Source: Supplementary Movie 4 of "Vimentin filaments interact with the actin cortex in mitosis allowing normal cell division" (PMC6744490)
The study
The authors express full-length vimentin, or vimentin shortened at its C-terminal tail, in cultured cells, and test what the tail does for filament organisation and for cell division.

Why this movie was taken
It is one of a set following live cells through mitosis with full-length or tailless vimentin. The cells are SW13/cl.2 human adrenal carcinoma cells, which have no cytoplasmic intermediate filaments of their own. They were transiently transfected with a plasmid giving untagged tailless vimentin (residues 1-411) and, as a separate product, a red fluorescent protein (not displayed here), plus a tracer amount of GFP-tagged vimentin(1-411). Green is the GFP-vimentin(1-411); grey is transmitted light (DIC). Single panel, one overlay. There is no marker for DNA, actin or microtubules. Images were taken every 15 min; the printed clock (h:min:s) runs from 0 to 6 h 45 min over 28 frames. No scale bar in the frames.

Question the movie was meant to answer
What happens to a cell expressing tailless vimentin, and to the green vimentin signal, over the time around mitosis?

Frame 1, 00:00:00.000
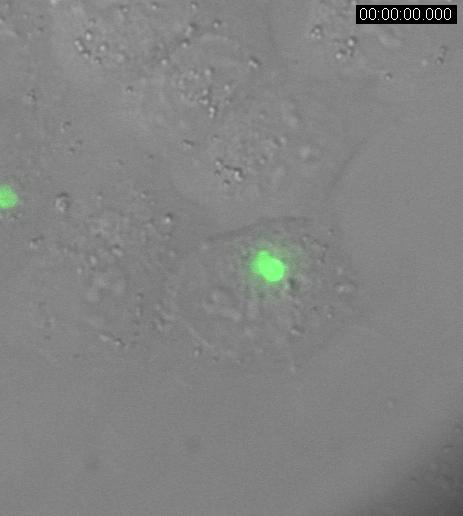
This is an SW13/cl.2 cell whose only cytoplasmic intermediate-filament protein is the vimentin it was given. Vimentin dimers pair through their central rods, and the head domain drives their assembly into filaments, which in interphase usually spread around the nucleus and outward along microtubules. In other cells, mitotic kinases such as CDK1 and Aurora B phosphorylate the head, loosening or rearranging the network so that it can be divided between daughters; vimentin can also join the actin-rich cortex of the rounded cell. Vimentin(1-411) keeps head and rod but lacks most of the tail, so the movie tests whether a cell can remodel and partition tailless vimentin, and still divide.

The cell is now in interphase: it lies flat and widely spread, and the pale, nucleolus-like bodies beside the green signal suggest an intact nucleus. Its GFP-vimentin(1-411) is not spread as a network but packed into one dense, two-lobed mass, probably next to the nucleus, like an aggregate gathered near the centrosome. The faint halo may be short filaments or soluble protein, although glare from so bright a mass could contribute. A neighbour at the edge also holds a compact mass, while most surrounding cells show no GFP, as expected from transient transfection.

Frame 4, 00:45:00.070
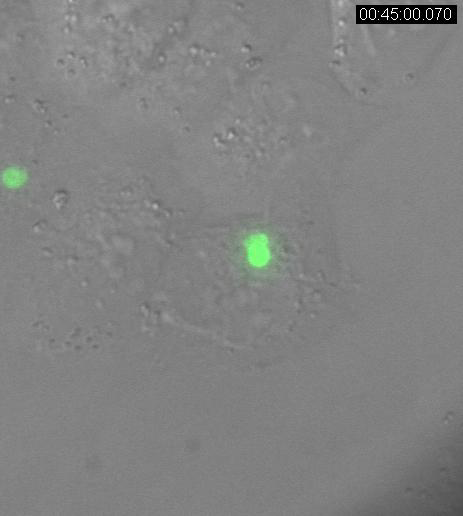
The cell is still in interphase and has not begun to round up for mitosis: it stays flat, while its margins shift modestly as adherent cells' margins do when actin-driven protrusions extend and withdraw. Pale bodies remain visible beside the mass, so the nucleus is probably still intact.

The vimentin(1-411) mass behaves as one cohesive body. Over 45 min it turns steadily by some tens of degrees and moves slightly within the cell, yet keeps its larger and smaller lobes joined and sheds no visible fragments or filaments. Slow turning of this kind could come from microtubule motors pulling on the mass, from rotation of the nucleus it probably lies against, or from the cell's own reshaping; without a microtubule or DNA marker these cannot be separated. The halo persists with no clear growth, so there is no sign yet that the mass is dissolving or spreading into a network. The neighbour's mass also remains compact.

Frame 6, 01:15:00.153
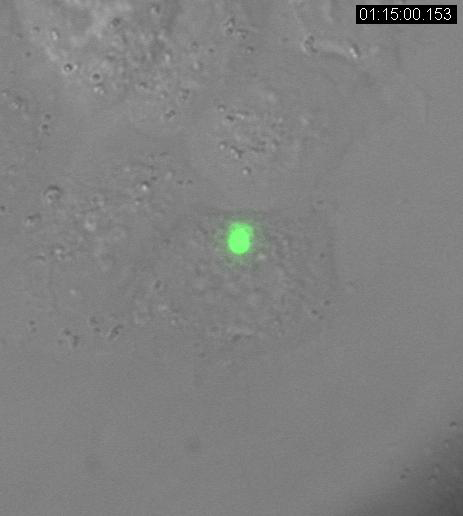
The cell is still in interphase: it remains flat and spread, and pale, nucleolus-like bodies still lie beside the mass, placing it probably at the edge of an intact nucleus. There is no rounding or other visible sign of mitotic entry. The ridge near its lower margin becomes less distinct, consistent with continuing actin-driven reshaping of the edge.

Vimentin(1-411) stays in one cohesive body. It shifts slightly toward the nearby cell border, and its smaller lobe turns on by some 25 degrees and then swings back by about 15, so the turning is unsteady, as expected if motors, nucleus and cytoplasm pull with changing strength. The notch between the lobes looks shallower, perhaps because they are packing together, though a change in viewing angle would look the same.

The faint halo shrinks to about half its area while the dense core hardly changes. If it holds soluble protein or short filaments, some may have joined the mass; a small change of focus or fading of weak signal could do the same. Either way, no filaments extend and tailless vimentin is not spreading into a network. The neighbour's mass has left the field and can no longer be compared.

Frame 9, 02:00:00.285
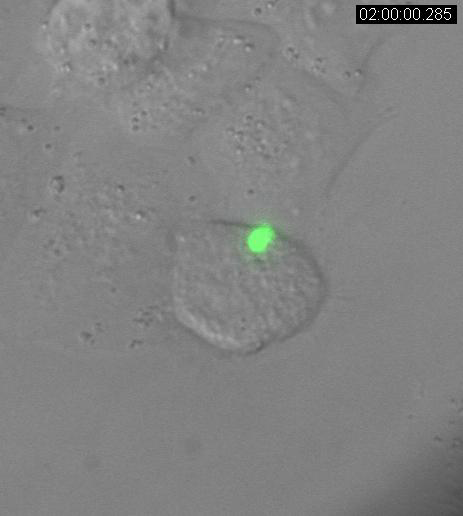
The cell is now rounding up, most likely on entering mitosis. It stayed spread until 1:45, then within one 15-minute step drew in its margins and became a thicker, sharply outlined body. In other cells, CDK1 drives this by dismantling focal adhesions, while RhoA-driven actomyosin tension and osmotic pressure round the cell; faint lines beyond its free margin may be retraction fibres. The nucleolus-like bodies are no longer distinguishable, which fits nuclear breakdown, though thickening could also hide them. Detachment from stress remains possible until the cell divides or fails to.

Vimentin(1-411) does not visibly loosen during this change. The mass resumes turning in its original direction, making nearly 90 degrees in two hours, so the back-swing was brief and some turning force persists. It stays compact and two-lobed, with no fragments, no clearly brighter cytoplasm and no signal along the cortex. It now lies against the cell border, partly because it drifted that way and partly because the margin retracted around the cell body. Mitotic kinases may be acting on the head domain, but any disassembly is too limited to see. A neighbour without visible GFP, already thick by 1:30, also sharpens its outline but is not a sphere.

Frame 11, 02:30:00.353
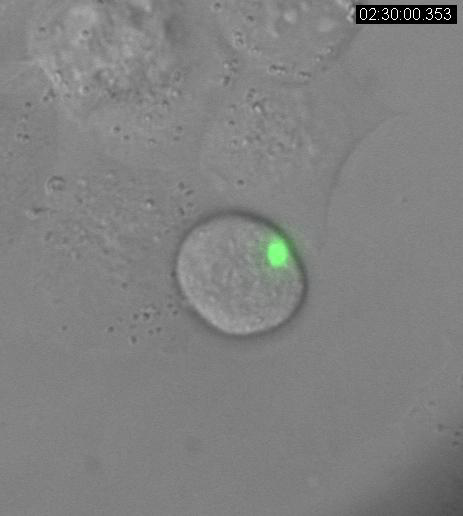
The cell has completed mitotic rounding: by 2:15 its margin was taut all round, and by 2:30 it is nearly spherical and visibly narrower. This probably reflects cortical actomyosin tension balanced by internal pressure, which makes room for a spindle. The interior now shows only fine granules with no nuclear outline, which strengthens the case for prometaphase or metaphase, although no chromosome plate can be identified with confidence.

Vimentin(1-411) remains one dense body beneath the cortex. It moves about 45 degrees around the cell, mostly after 2:15, perhaps carried by turning cytoplasm or by microtubules and motors as the spindle forms. By 2:30 its two lobes appear as an oval about a fifth smaller in area, from tighter packing, an end-on view or a focus change. Its halo is meanwhile about half as large again as at 2:00. That could be the first subunits loosening as mitotic kinases act, but a mass lifted by a rounding cell would also blur, and some of the halo must be glare because it spills past the cell edge. No fragments or cortical layer appear.

The GFP-negative neighbour stays thick but loses its sharp outline and shows nucleolus-like bodies, so its earlier change was probably not mitotic rounding.

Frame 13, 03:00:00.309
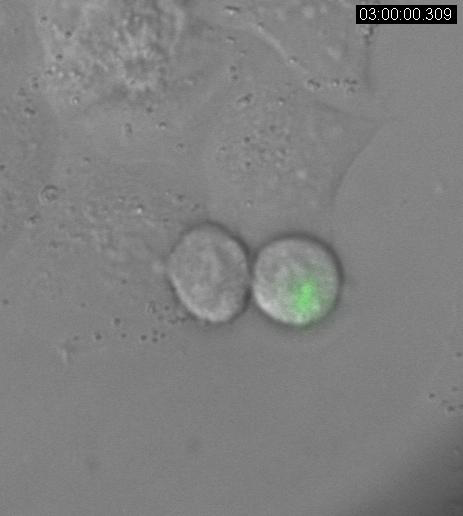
The cell has divided, which confirms that the rounding was mitotic. It was still one sphere at 2:45, when a faint pale band lay across it roughly parallel to the later furrow, possibly the chromosome plate; by 3:00 two rounded daughters of roughly similar size meet at a narrow contact. Furrowing, and probably chromosome separation, therefore fell within one 15-minute gap, the furrow presumably closed by a RhoA-driven actomyosin ring. Tailless vimentin has not blocked furrowing, about an hour after rounding began, but abscission cannot be judged: a thin midbody bridge could still join the daughters.

Vimentin(1-411) has gone almost entirely to one daughter, with none visible in the other. By 2:45 the mass had moved a further 30 degrees or so along the cortex to the side that became this daughter, near the future division pole, so the furrow formed well away from it. At 2:45 its displayed signal also fell by about half and became diffuse, and it stays so at 3:00, although objects on the substrate remain sharp. The focal plane therefore did not shift for the whole field: either mitotic kinases loosened the mass, or the tall, round cell lifted it out of focus. The signal does not spread evenly through the cytoplasm or into the sister, so any loosening is local.

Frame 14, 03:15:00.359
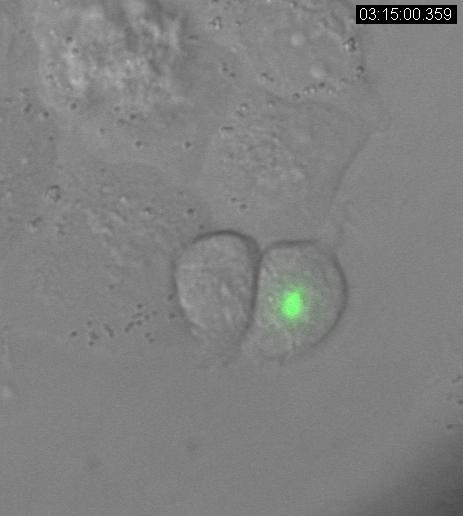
Both daughters are leaving mitosis and beginning to respread. Each has lost its taut spherical outline, flattened and pushed a thin, ruffled margin onto the open substrate, and their narrow contact has widened into a long, straight border. In other cells, falling CDK1 activity and phosphatase action relax the mitotic cortex and let integrin adhesions and Rac-driven actin protrusion return, which probably explains this fast change. The border could hide a midbody bridge, so abscission remains open.

Vimentin(1-411) is again one compact body, now nearer the middle of its daughter, with none visible in the sister. Its total displayed signal is back near the 2:30 level, so little tailless vimentin was lost through division. Its recovery is incomplete, however: the dense core is still smaller than at 2:30 and the halo around it wider. That fits a mass coming back toward the focal plane as its cell flattens, and equally one partly loosened in mitosis and repacking as its head domains are dephosphorylated. The inheritance is all-or-nothing as far as GFP can show; the sister could hold a little soluble protein below detection.

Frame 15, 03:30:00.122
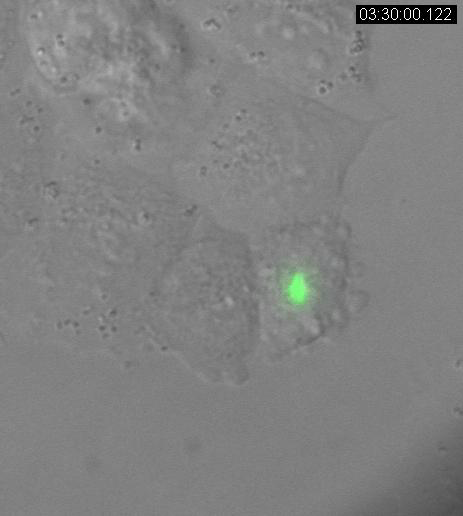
The two daughters now leave mitosis differently. Both have enlarged their footprint in 15 minutes, the sister without visible vimentin by about half and the vimentin(1-411)-bearing daughter by about a quarter, so the two now cover nearly equal areas. Their surfaces differ more than their spread. The sister is flat and smooth with a thin margin on the substrate, presumably through actin-driven protrusion and new integrin adhesions. The vimentin-bearing daughter looks thicker and rougher, and its free edge is studded with small, rounded bulges, most likely blebs. Blebs form where pressure from the contractile cortex pushes out membrane that is weakly attached to it; in other cells they are common late in division and usually subside as the cortex settles. The vimentin load might be delaying this daughter's cortical recovery, but a normal lag between sisters or early stress would look the same, and one pair cannot decide.

Vimentin(1-411) stays a single compact body, now tapered at one end and slightly shifted. Mitotic exit has not yet turned it into a network, and no GFP appears in the sister. The daughters remain side by side, so abscission is still unresolved.

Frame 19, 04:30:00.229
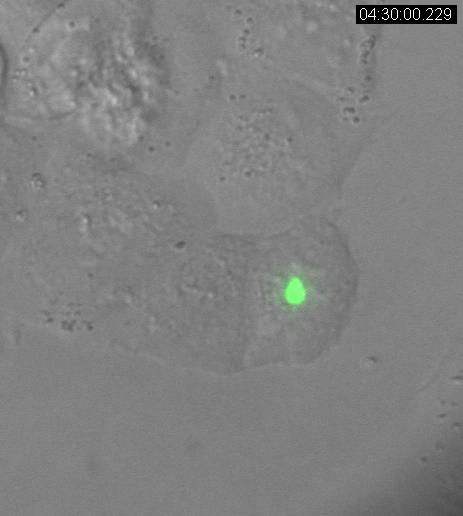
The vimentin-bearing daughter has now recovered from division. Its blebs shrink from 3:45 and are nearly gone by 4:15, and by 4:30 it has a smooth, rounded, thin margin on the substrate, with little further gain in area. Probably its cortex has relaxed and re-anchored to the membrane, so that pressure no longer pushes out bulges and actin can drive a continuous lamella. Its lag behind the sister in smoothing its surface was therefore temporary, between 45 minutes and an hour, which argues against lasting stress; whether the vimentin load caused it remains open. The sister stays flat and broad. A seam still separates the two cells, but a thin midbody bridge could lie hidden there.

Vimentin(1-411) remains one dense body near the middle of its daughter, appearing rounder and then tilted before returning to a teardrop shape, probably through small turns or focus changes. Its bright core sharpens gradually until about 4:00 and the halo continues to shrink to 4:30, in step with the flattening of its cell; refocusing, repacking or both could explain this. About 90 minutes after cleavage was first seen, no filaments extend from it and the sister shows no GFP, so return to a spread, interphase-like shape has not dispersed the aggregate.

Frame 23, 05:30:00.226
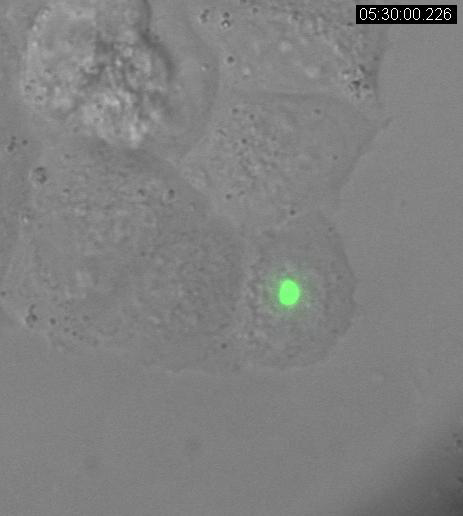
Both daughters now appear settled in early interphase and remain together at the edge of the cell group. The vimentin-bearing daughter stays flat, and its free margin turns angular around 4:45 to 5:00, then rounded again, without net advance. This suggests that local actin protrusion and retraction are roughly balanced after the faster respreading that followed mitosis. Blebs do not return, so the recovery holds. The seam with the sister becomes harder to see, perhaps because their thin edges overlap or focus has shifted. Re-fusion is unlikely, since the mass stays in its own daughter, but abscission still cannot be confirmed.

Vimentin(1-411) remains one compact body, changing from a teardrop to a blunter oval with only small tilts and shifts. Some two and a half hours after cleavage was first seen, it extends no filaments and the sister shows no GFP. Time in interphase alone is therefore not visibly reorganising it, which suggests a stable, tightly bound aggregate, although subunits could still exchange unseen.

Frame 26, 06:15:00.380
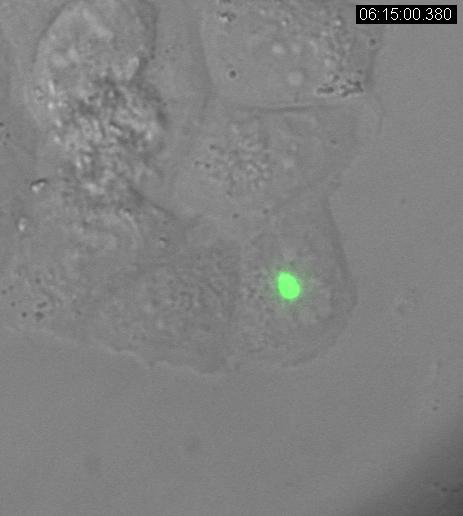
The vimentin-bearing daughter remains a spread interphase cell, but its free edge is being remodelled. The edge stays rounded until 6:00, then by 6:15 straightens into a long, distinct border reaching up beside the neighbouring cell. Probably this daughter has extended into the corner between them, or the neighbour has drawn back, and actomyosin tension now pulls the edge straight between two anchored points; an actin or adhesion marker would be needed to show this. The sister keeps a gently ruffled free margin with little net advance. The seam between the daughters is visible again, so its earlier fading was most likely focus or overlap, further evidence against re-fusion; abscission itself remains unproven.

Vimentin(1-411) changes from oval to nearly round and back to a tilted teardrop, consistent with a cohesive body turning rather than unpacking. Its apparent area is now some 10 to 20% larger than at 4:30. Continued synthesis or capture of soluble subunits could enlarge it, but a broader face turned to the viewer or a focus change would look the same. More than three hours after cleavage was first seen, it still extends no filaments and none is visible in the sister.

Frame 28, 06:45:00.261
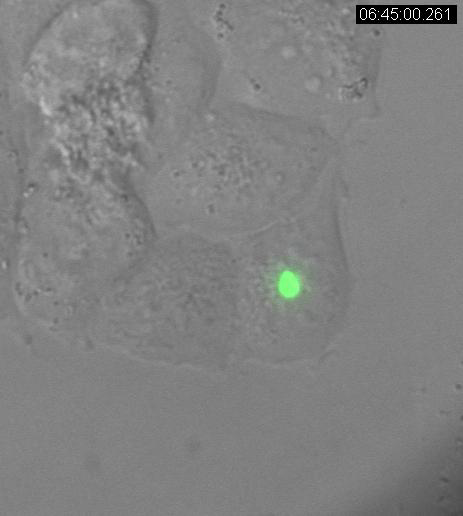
Both daughters are still interphase cells, and their borders are being reset by the cells around them. The neighbour beside the vimentin-bearing daughter withdraws its thin free margin, mostly by 6:30, while the daughter's upper corner reaches slightly further along it. Its free edge is briefly ragged, then smooth and slightly concave, as expected if actomyosin tension pulls it between adhesions. Neighbour withdrawal therefore contributed to the reshaping suspected earlier. A GFP-negative cell beyond the sister thickens and gains a sharp, curved border by 6:45, perhaps through contraction; mitotic entry cannot be judged.

Vimentin(1-411) passes from teardrop to nearly round to a blunt teardrop, again without unpacking. About 3 h 45 min after cleavage was first seen, no filaments extend from it and the sister shows no GFP. This cell thus divided, while its tailless vimentin stayed aggregated and went essentially whole to one daughter. Transient mitotic loosening and incomplete abscission remain possible, and linking the aggregation to tail loss requires the full-length comparison.

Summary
In SW13/cl.2 cells, introduced vimentin supplies the only cytoplasmic intermediate-filament protein. In other cells, mitotic kinases phosphorylate type III filaments, and blocking this can leave a filament bridge between daughters [PMC3861614]. Here, vimentin(1-411) began as one dense, two-lobed mass, probably beside the nucleus, with no visible network; it turned nearly 90 degrees in two hours. The cell stayed flat until 1:45, was rounding by 2:00 and was nearly spherical by 2:30, while the mass moved around beneath the cortex. By 2:45 the displayed signal had fallen by about half and become diffuse, through partial loosening or local loss of focus. Two daughters were present by 3:00, so furrowing probably fell between those frames. At 3:15 one daughter held a compact mass, with total signal nearly recovered, and the other had no visible GFP. Both daughters enlarged to nearly equal areas by 3:30, but the GFP-negative sister was already smooth and flat while the vimentin-bearing daughter blebbed, recovering by 4:30. Both stayed spread until 6:45. The mass became a single teardrop or oval but never extended visible filaments.

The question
This movie answers the question partly. The expressing cell rounds up (2:00) and divides into two daughters (3:00 to 3:15) that both respread (3:30 to 4:30), so tailless vimentin did not prevent furrowing or re-adhesion here. The signal persists as a compact aggregate, forms no visible cortical layer and passes essentially whole to one daughter (3:15, 6:45). The dimming at 2:45 to 3:00 leaves brief loosening possible. In companion movies, full-length vimentin instead spreads through the mitotic cytoplasm and reaches both daughters, while another cell with vimentin(1-411) stays rounded for hours and ends in fragmentation. Successful division is thus one outcome, whose frequency this cell cannot give, and the contrast supports a role for the tail without proving it: one full-length interphase cell also holds a compact mass. Abscission, chromosome segregation and nuclear number cannot be judged without markers, and unlabelled protein is seen only as far as the tracer reports it.

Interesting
1. The mass lay well away from the furrow and entered one daughter. It could be tethered near one spindle pole, as polyglutamine aggresomes are when they pass to a single daughter [PMC1750924], or have been displaced there by chance. The one-sided inheritance is clear; its mechanism is a guess. Centrosome and microtubule markers, dynein inhibition and many divisions would test it.

2. The vimentin-bearing daughter was thicker and blebbed at 3:30, recovering by 4:30, although it covered nearly as much substrate as its sister. The load could weaken membrane-cortex attachment, or sisters may simply differ. The lag in smoothing is clear, the cause uncertain. Compare sister pairs with aggregates, full-length vimentin or no vimentin, imaging actin and phosphorylated ezrin.

3. The mass's bright core is about a third smaller at 4:30 than at 0:00, then enlarges to about three quarters of its starting area by 6:45. Mitosis may compact it or remove subunits, with later regrowth by synthesis or capture, but orientation, focus and saturation could mislead; confidence is low. Unsaturated z-stacks with total GFP measurement, FRAP and phospho-vimentin staining would distinguish these.

